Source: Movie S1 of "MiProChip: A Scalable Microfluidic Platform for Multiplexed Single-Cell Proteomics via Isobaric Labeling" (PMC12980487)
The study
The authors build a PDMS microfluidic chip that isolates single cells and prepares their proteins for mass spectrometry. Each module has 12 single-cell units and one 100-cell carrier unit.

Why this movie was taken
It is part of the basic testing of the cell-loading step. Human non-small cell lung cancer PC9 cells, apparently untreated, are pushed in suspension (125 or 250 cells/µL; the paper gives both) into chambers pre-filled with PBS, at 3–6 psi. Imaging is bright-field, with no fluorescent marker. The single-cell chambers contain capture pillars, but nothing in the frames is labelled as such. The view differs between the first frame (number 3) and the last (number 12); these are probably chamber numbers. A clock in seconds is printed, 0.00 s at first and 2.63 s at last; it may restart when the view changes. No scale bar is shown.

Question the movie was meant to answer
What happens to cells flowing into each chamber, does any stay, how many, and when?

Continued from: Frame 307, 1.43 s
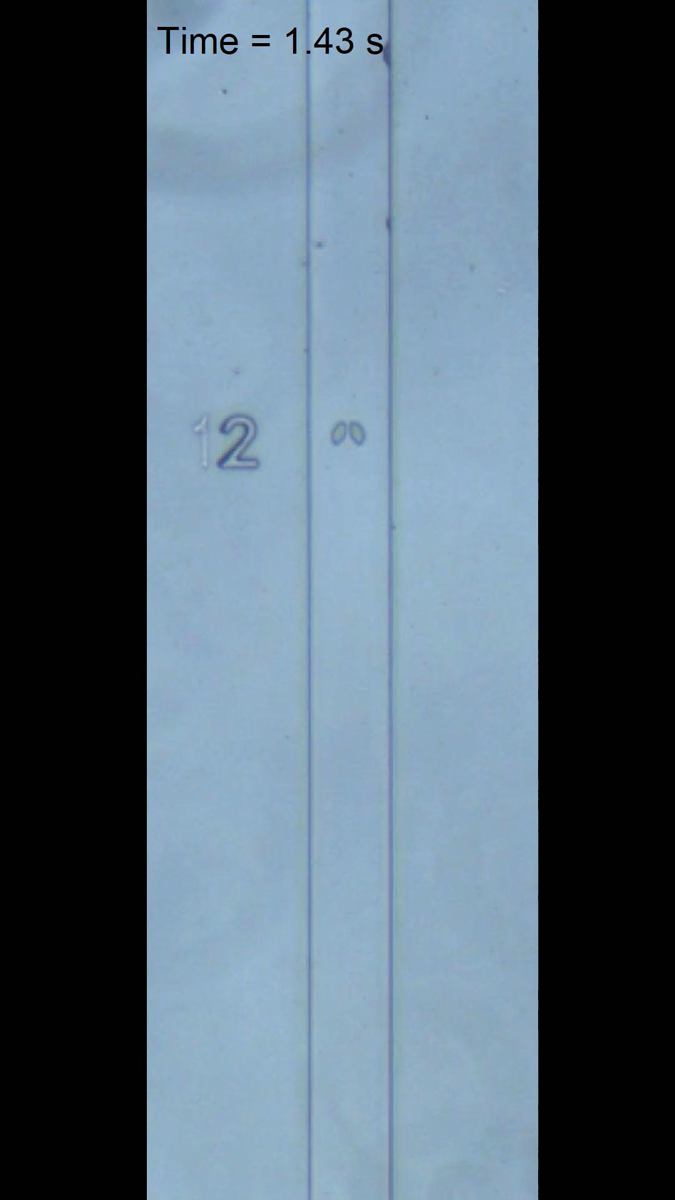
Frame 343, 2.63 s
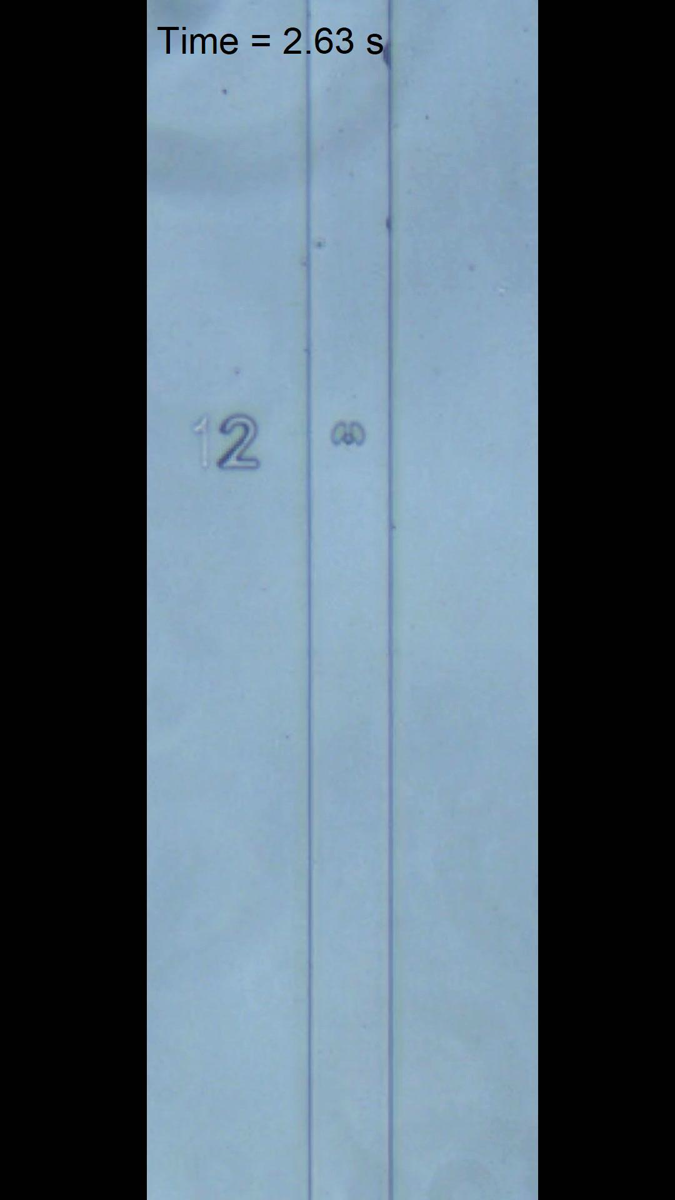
Chamber 12 has now probably captured one PC9 cell out of a burst, but not the first to arrive. At 1.77–1.80 s a dark body, probably a cell, lies near the midline only a few cell diameters outside the pillar mouth. By 1.83 s it is gone and the trap is still empty, so an open trap can fail to hold a cell that comes close. Whether that body went around the pillars or squeezed through the gap was not caught. At 1.83–1.87 s three separate bodies, probably cells, follow near the midline on the mouth side, with a close pair, perhaps a doublet, farther back. By 1.90 s a compact body fills the pillar mouth and the others are gone. The order again fits flow from mouth to narrow end, although which body lodged was not seen.

The cell then stays through 2.63 s, about 0.73 s without measurable advance, again fitting drag balanced by cortical and nuclear stiffness. The remaining bodies may have been diverted around it, or some may also have missed the open trap first.

Such clustering weakens my picture of sparse, independent arrivals; uneven mixing or clumping is possible. All five trials end with one recognisable retained body, but a tight doublet remains possible, and clips may have been chosen for success, so they give no capture rate.

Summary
Pressure-driven flow carries suspended PC9 cells through PBS to paired pillars that form a funnel. Drag probably seats a cell in the wider mouth, while its cortex and nucleus resist squeezing through; capture within about 0.07 s leaves no time for integrin adhesion to mature. The movie shows five separate trials, and the clock restarts in each. Every trap begins empty and gains one recognisable body, probably a cell: chamber 3 between 1.33 and 1.37 s, a second chamber (label probably 11) between 1.47 and 1.50 s, chamber 7 between 0.87 and 0.90 s, another chamber 11 between 1.50 and 1.53 s, and chamber 12 between 1.87 and 1.90 s. New camera images come only about every 0.07 s, so each time is good to about that. Each body stays to the end of its view, for about 0.4 to 1.2 s. Other bodies, probably cells, appear in all five trials without being retained. In chamber 3 one is followed along the midline to just behind the seated cell and is gone in the next image, which establishes flow from mouth to narrow end there; the order of events in chambers 11 and 12 agrees.

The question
The movie answers this largely. In all five chambers one recognisable body reaches the pillars and stays, while others leave. Empty traps appear at 0.00 s (chambers 3 and 11), 1.03 s (second chamber) and 0.43 s (chamber 7); the 2.63 s frame shows chamber 12 occupied. The clearest sequence is chamber 3, where one body approaches from 1.23 s and one is seated at 1.37 s, and a second is turned away between 1.50 and 1.70 s. Occupied traps refuse further bodies in chamber 3, the second chamber and chamber 11, and probably in chamber 7. Capture is not certain for every arrival: in chamber 12 a body comes close to the open trap at 1.77–1.80 s and is gone by 1.83 s with the trap still empty. Clips may have been cut around successful captures, so they give neither delivery times nor a capture rate. Single occupancy is probable, not proven, because a tight doublet could look like one cell. Longer retention and viability are not shown.

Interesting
First, seated cells barely move. In chamber 7 the cell settles by about a fifteenth of its diameter, mostly within 0.3–0.4 s, and stops; the others show no clear advance into the gap. A quick viscoelastic adjustment before cortex and nucleus balance drag would explain this, but the shift is near the resolution limit; moderate to low confidence. Longer, higher-magnification imaging at stepped pressures, with and without actin or myosin inhibitors, would test it.

Second, bodies arrive in groups in the second chamber and chambers 11 and 12, some perhaps doublets. Cadherin contacts surviving detachment are possible, since PC9 cells express E-cadherin (PMC13409766); sticky DNA from dead cells could also cause clumping, and so could uneven mixing. Clustering is fairly clear, its cause is not. Count clumps before loading, compare calcium chelation, DNase and straining, and stain nuclei to expose doublets.

Third, the trap may select by size or stiffness, since small or soft cells could slip through. That would bias single-cell proteomes, for instance by cell-cycle stage. This is speculative: the chamber 12 body that left the open trap may simply have flowed around it, and no passage through a gap was seen. Compare size, DNA content and deformability of retained and escaping cells.

